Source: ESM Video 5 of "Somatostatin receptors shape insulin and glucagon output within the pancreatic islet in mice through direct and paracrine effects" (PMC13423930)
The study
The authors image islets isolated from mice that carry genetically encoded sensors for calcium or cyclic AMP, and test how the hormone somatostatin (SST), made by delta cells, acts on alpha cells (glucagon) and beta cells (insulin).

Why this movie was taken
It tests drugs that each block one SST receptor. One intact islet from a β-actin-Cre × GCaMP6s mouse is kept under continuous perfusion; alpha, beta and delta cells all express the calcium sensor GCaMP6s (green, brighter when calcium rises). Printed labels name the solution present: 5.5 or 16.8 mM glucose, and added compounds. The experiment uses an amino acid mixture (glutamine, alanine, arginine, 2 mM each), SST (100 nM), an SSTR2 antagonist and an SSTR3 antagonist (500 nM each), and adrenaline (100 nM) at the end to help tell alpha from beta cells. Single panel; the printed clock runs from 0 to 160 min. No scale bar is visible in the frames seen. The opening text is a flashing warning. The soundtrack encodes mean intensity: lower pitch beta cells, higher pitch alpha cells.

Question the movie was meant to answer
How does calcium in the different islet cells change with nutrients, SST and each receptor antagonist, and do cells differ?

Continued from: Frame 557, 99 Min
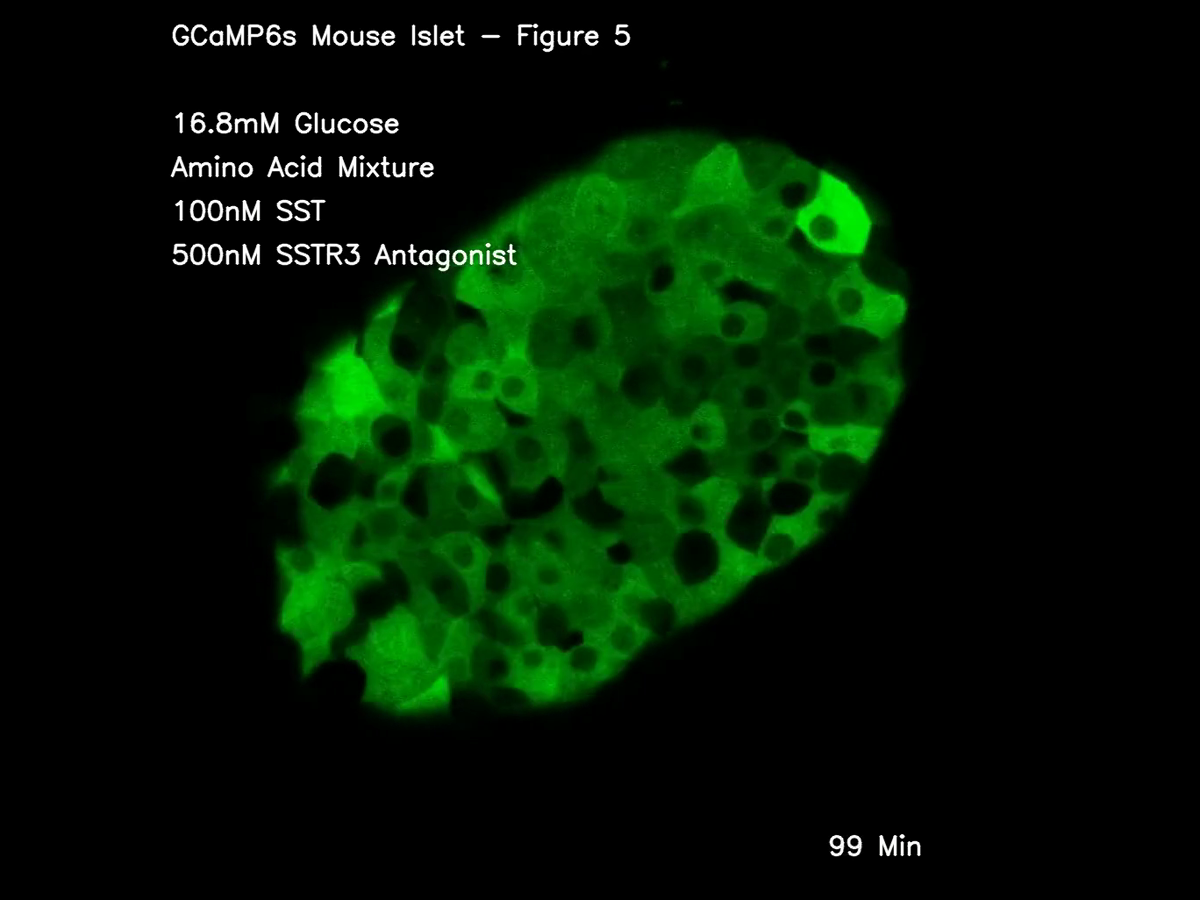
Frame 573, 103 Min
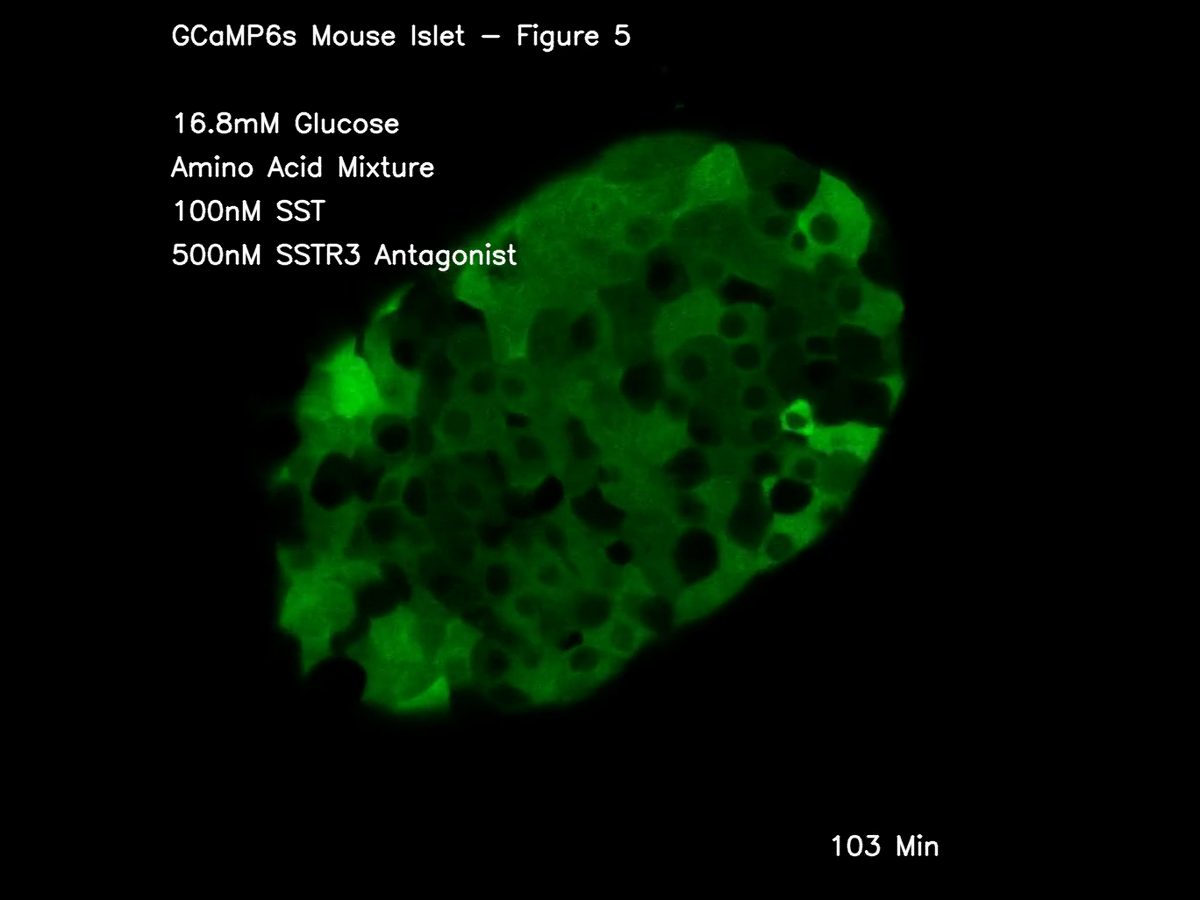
The rise under SSTR3 blockade proves transient. Mean beta-cell calcium falls from its peak at 99 to about two thirds of it by 103 min, with the antagonist still present. The end territory dips at 100-101 and recovers at 102 on its own rhythm, while interior regions, which had risen without cycling before, stay up until about 101 and then drop. So the end's timing owes much to its spontaneous cycle, but the wider rise does not. Adaptation, or stronger repolarising potassium currents after the calcium load, could end it, and somatostatin receptors other than SSTR3 may still hold beta cells back.

The alpha-like cells follow a similar course: up to seven of seventeen are lit at 99-102, including a rimmed interior cell that flares at 100-101, and none is clearly lit by 103. The elongated interior cell and the large edge cell stay bright through 101, then fall, the edge cell together with its flank. The small rimmed cell behaves differently. It is lit at most sampled times and its spikes are at their tallest, so it keeps firing after the others quieten. If it is a delta cell, somatostatin may restrain it as well, but one cell cannot show that.

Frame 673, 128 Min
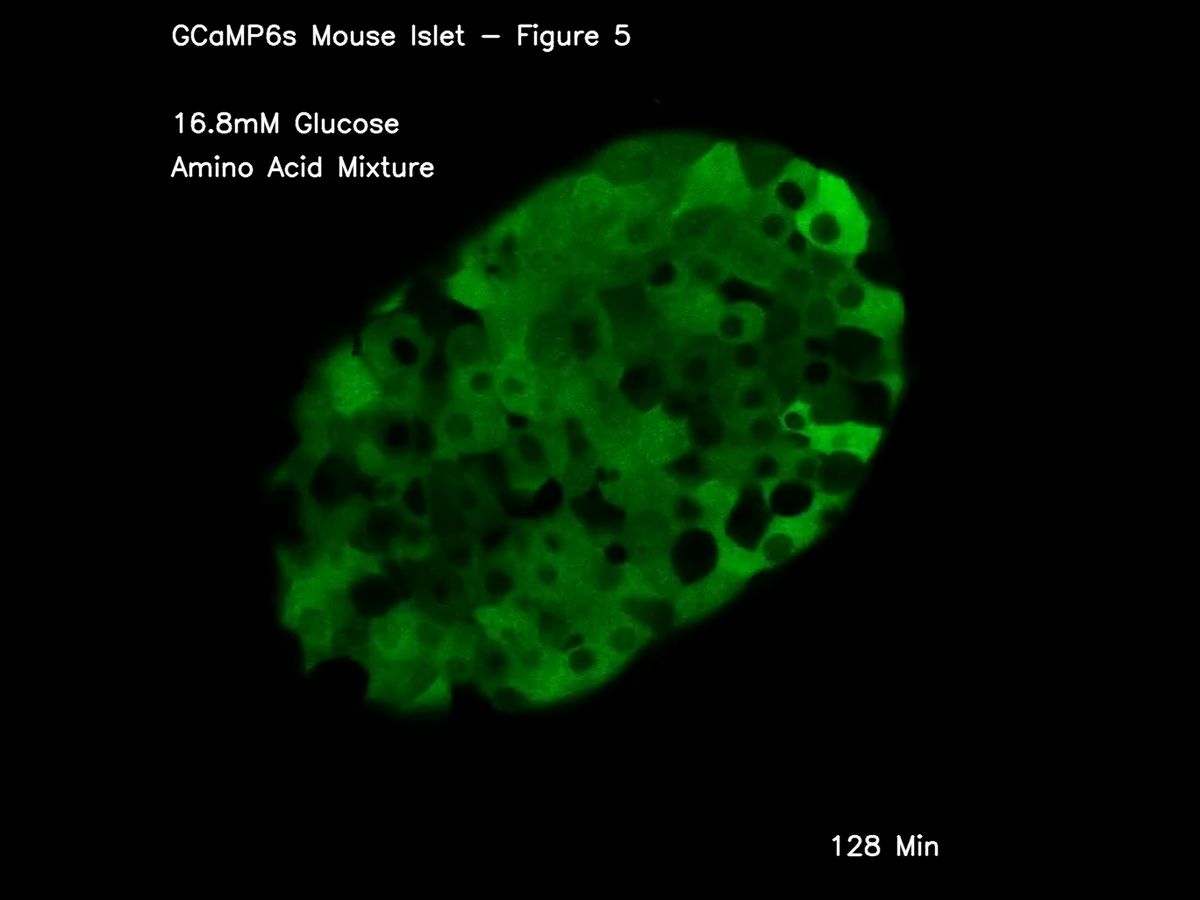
The beta cells make a second, smaller rise at 105-106 min with the SSTR3 antagonist still present, then return under somatostatin alone to about the level they held before the antagonist. Mean calcium reaches a low near 111 and swings around the same value through 127, and the end territory keeps its roughly four-minute cycle. The return is consistent with SSTR3 restraining beta cells, but calcium was already falling to that range by 104, before the drug was withdrawn. Few alpha-like cells fire in this period, mostly none or one at a time and never more than three.

Removing somatostatin at 127 raises both populations. By 128 much of the beta tissue is brighter, and five of the seventeen alpha-like cells show cytoplasm around dark nuclei, including one near each end. Losing Gi signalling probably closes potassium channels and frees calcium channels in both, though the end territory was also rising in its cycle.

The small rimmed cell spikes on and off through 122 min, is quiet from then until about 127, and fires again as somatostatin leaves. Several large cells stay dark, which argues against a uniform gain in brightness.

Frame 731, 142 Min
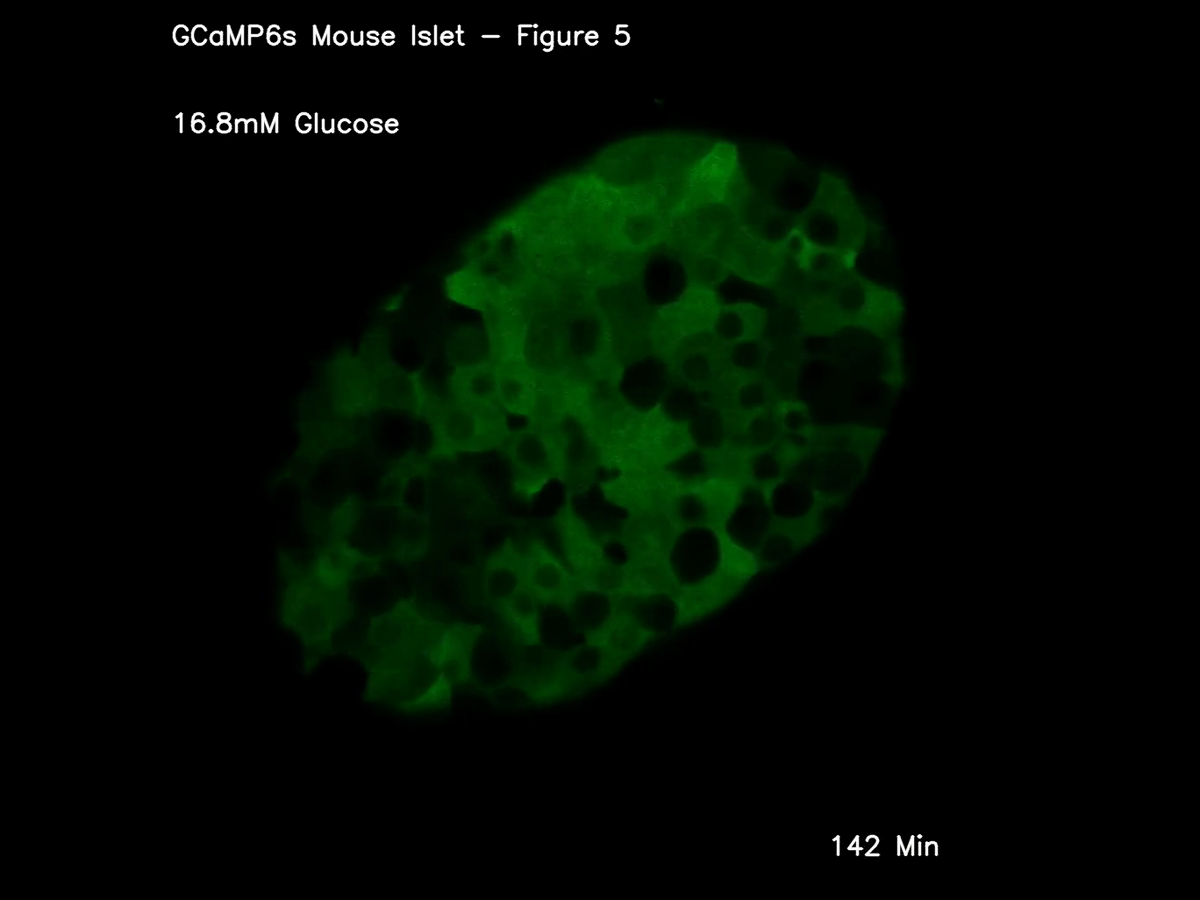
Without added somatostatin the gain is modest and does not last. Beta calcium peaks at 129 and 132 min, then swings around its earlier level, and the end territory keeps its rhythm with peaks near 132, 136 and 140. Two to seven alpha-like cells fire at most times until about 134 and fewer afterwards, in short unsynchronised bursts. This is weaker than the shared surge under the SSTR2 antagonist. Endogenous somatostatin could still be restraining them, or the cells may have run down.

At 142, as the amino acids are withdrawn, calcium falls across much of the islet. The end territory was also due to fall, but flanks that had hardly been cycling drop too, so the loss of arginine's positive charge and of sodium-coupled alanine entry probably matters. The central band holds more signal, as expected if glucose still closes K-ATP channels there. The large edge cell collapses, and thin rims light beside it, in the place where cell borders were lit at 5.5 mM, so these are probably delta cells. An interior rimmed cell lit at 128 is dark by 133, so its burst ended on its own. The small rimmed cell goes on spiking, for example at 134 and 137.

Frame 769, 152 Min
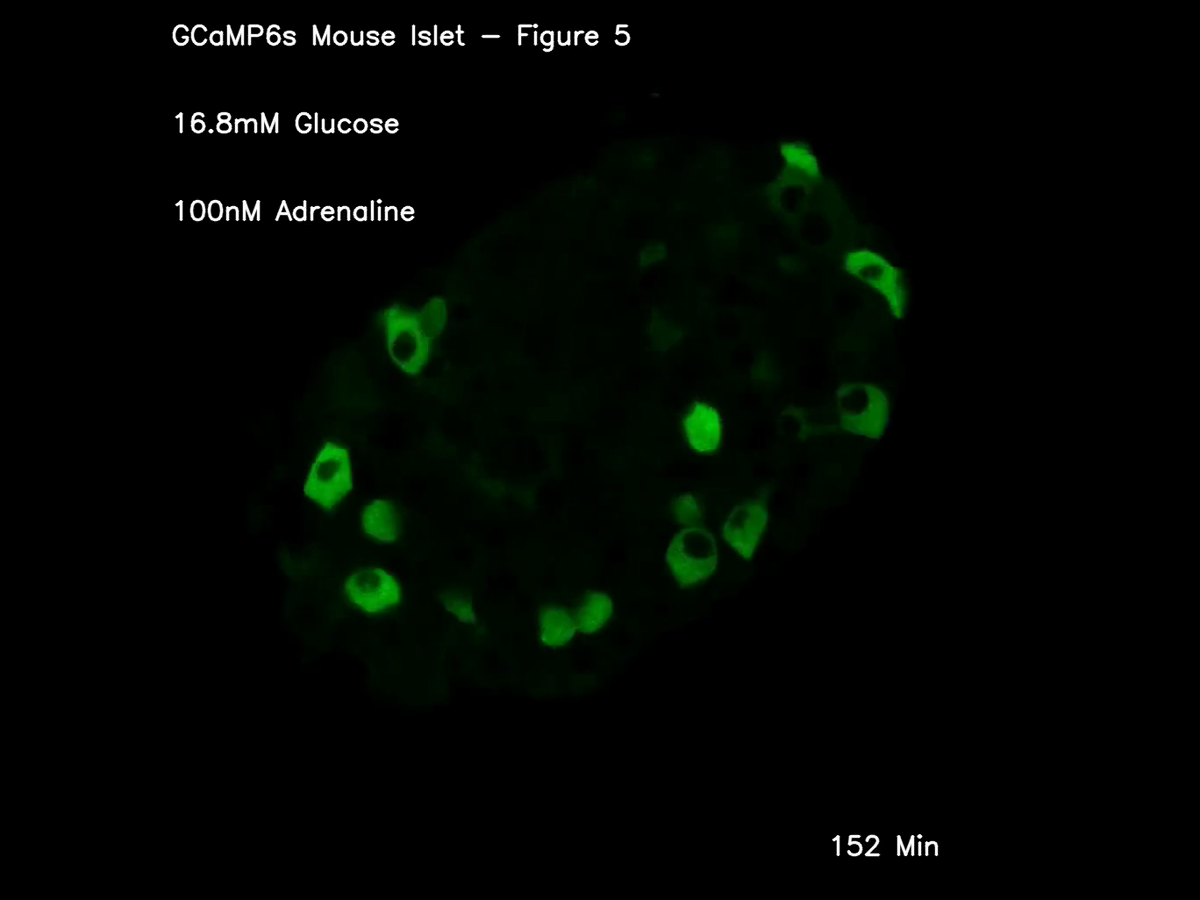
With glucose alone, the beta cells sink to about half their previous mean calcium for nine minutes. The end territory still surges at 145 and 150 but falls nearly to rest between, while the upper and lower flanks and the large edge cell stay low, so the fall at 142 was mainly lasting amino acid loss, with the end's own cycle added. The alpha-like cells are almost silent, while the small rimmed cell and thin rims elsewhere keep firing, so high glucose sustains these probable delta cells but not the alpha cells.

Adrenaline then splits the islet into two populations. Beta calcium collapses within about a minute and every region is nearly dark by 152, unlike any earlier trough. Fifteen of the seventeen cells that answered the amino acids, mostly peripheral and many of them dark holes a moment before, light strongly. Responding to amino acids and adrenaline but not to glucose makes them very probably alpha cells. From other work, α2 receptors make beta cells less excitable, while β- and α1-receptors raise cAMP and calcium in alpha cells (PMC9640998). The small rimmed cells active at 5.5 mM go dim, which suits delta cells, since α2 receptors probably inhibit them; lost somatostatin may further free the alpha cells.

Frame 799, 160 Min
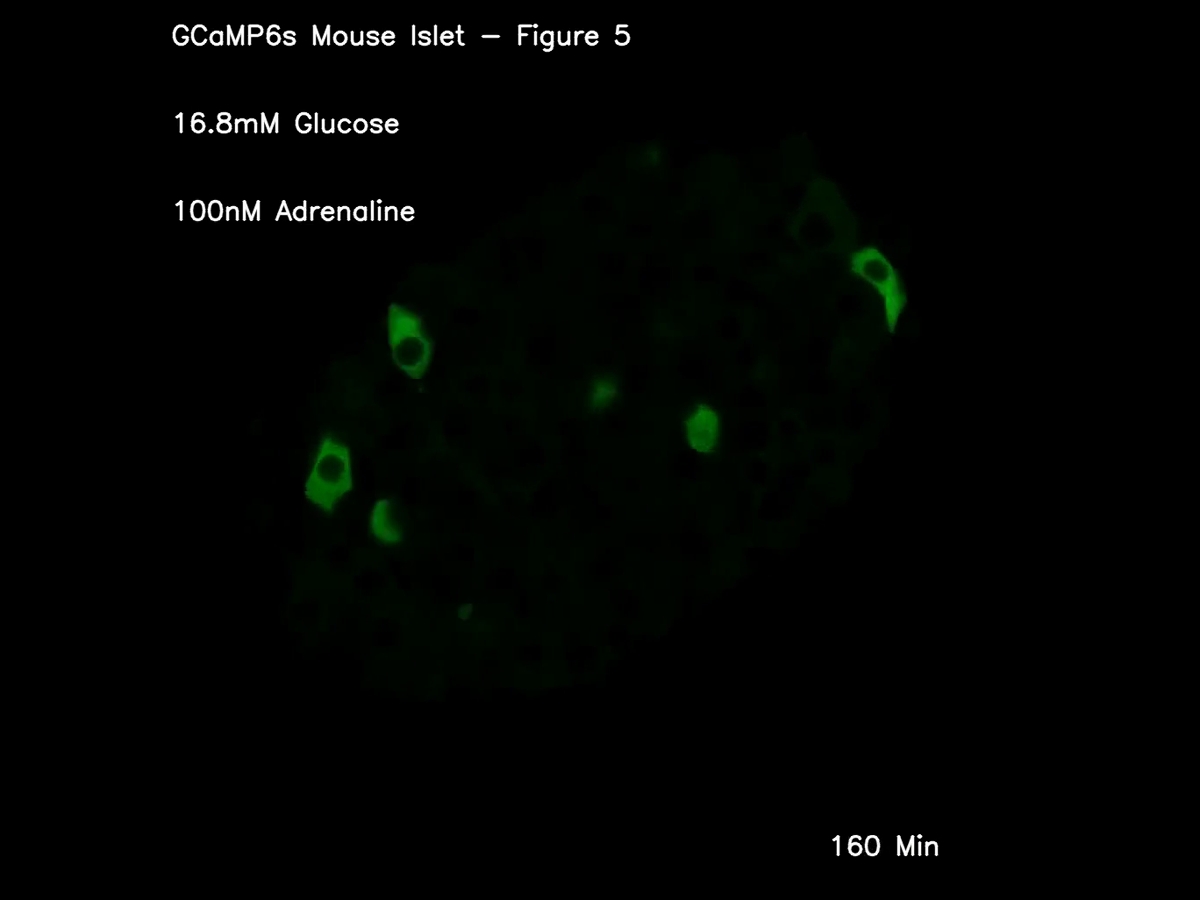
Adrenaline still holds the beta cells silent, while the alpha-cell response shrinks from a shared surge to separate bursts in a few cells. Beta signal keeps sinking between 152 and 160 min to about its resting level despite 16.8 mM glucose, so α2 inhibition shows no sign of fading.

Two large interior cells still dark at 152 light within the next half minute, so the surge reaches almost all seventeen alpha cells, then halves by 153. The two interior latecomers are dark again by 153. The adjoining pair on the lower flank is nearly dark by 153, and their large rimmed neighbour fades by 154. After that three to seven cells are lit at a time. Store depletion, receptor desensitisation or calcium channel inactivation could end the first phase. The most persistent cells are two at opposite edges, yet one dips at 156 and the other goes dark at 158-159 before returning at 160. A rimmed side-edge cell flashes at 154, 157 and 160 and is dark in between, and a large interior cell fires again at 156-158. Such full returns argue against bleaching or focal drift, and suit repeated store release or electrical bursting.

The small rimmed cell stays silent. Alpha cells thus share a trigger but not a rhythm; a single late sample would miss many.

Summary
The islet combines coupled beta cells, alpha-like cells that need amino acids or adrenaline to fire, and cells with thin processes that are probably delta cells. At 5.5 mM glucose only the last group flickered (0-12 min). At 16.8 mM it fired together at 13 min, just ahead of the beta cells, whose calcium spread across nearly the whole islet by 16 and broke into regional oscillations. One bright interior cell lost its signal at 15-18 min. Amino acids lit all seventeen followed alpha-like cells by 33 and damped beta oscillations; the alpha response declined over about ten minutes. Somatostatin quieted the alpha-like cells, lowered beta calcium by about 30% by 57, and deep four-minute oscillations returned at one end. The SSTR2 antagonist lit up to thirteen of seventeen alpha-like cells at once (69-70) and raised beta calcium; washout silenced the alpha-like cells by 79. The SSTR3 antagonist raised beta cells and some alpha-like cells transiently (97-102). Removing somatostatin gave a modest rise at 128-132. Losing amino acids halved beta calcium. Adrenaline silenced beta and delta-like cells and fired the alpha-like cells from 152.

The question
The movie answers much of it for one islet. Nutrient and adrenaline effects are clear, and the three cell groups differ in timing and response. SSTR2 as a brake on alpha cells is well supported: they were quiet in somatostatin, fired together under the antagonist and fell silent on washout. The beta-cell rise seen at the same time is less clear, since beta receptors or signals from alpha cells could cause it. SSTR3 restraint of beta cells is supported by the rise at 97-101 in regions that were not cycling, but the rise did not last, and calcium had fallen before the drug was removed. Alpha-like cells also fired then, so the SSTR3 effect was not confined to beta cells. The end territory oscillates every four minutes throughout and can mislead in single frames. Slow dimming and the fixed drug order also limit the comparison. Traces from several islets, with the order reversed, are needed.

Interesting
1. Probable delta cells fire at 5.5 mM and lead the beta cells at 13 min. The small rimmed cell spikes every one to two minutes, is lit most often during the SSTR3 antagonist (97-107), and stops under adrenaline. Delta cells may restrain themselves through somatostatin receptors, or simply follow active neighbours. I am fairly confident of the identity, less of the cause. A delta-specific sensor or somatostatin staining after imaging would test it.

2. Beta cells oscillate in territories with sharp borders (30-32, 72, 142-150 min). The end cycles every 2.7 minutes in glucose and about four minutes in somatostatin, while the central band hardly cycles. Coupling may be weak at the border, or metabolism may differ. I am confident of the pattern, not the cause. Photobleaching recovery of a gap-junction dye and connexin 36 loss would test it.

3. The beta surge under the SSTR2 antagonist is followed at 72 min by a trough in which calcium halves and the end falls almost to rest, while thin processes light there. Released alpha cells may stimulate delta cells, whose somatostatin then acts on beta cells through other receptors, or the end's own cycle may simply have deepened. Confidence is low; repeating the step with both antagonists, and with glucagon receptors blocked, would separate these.

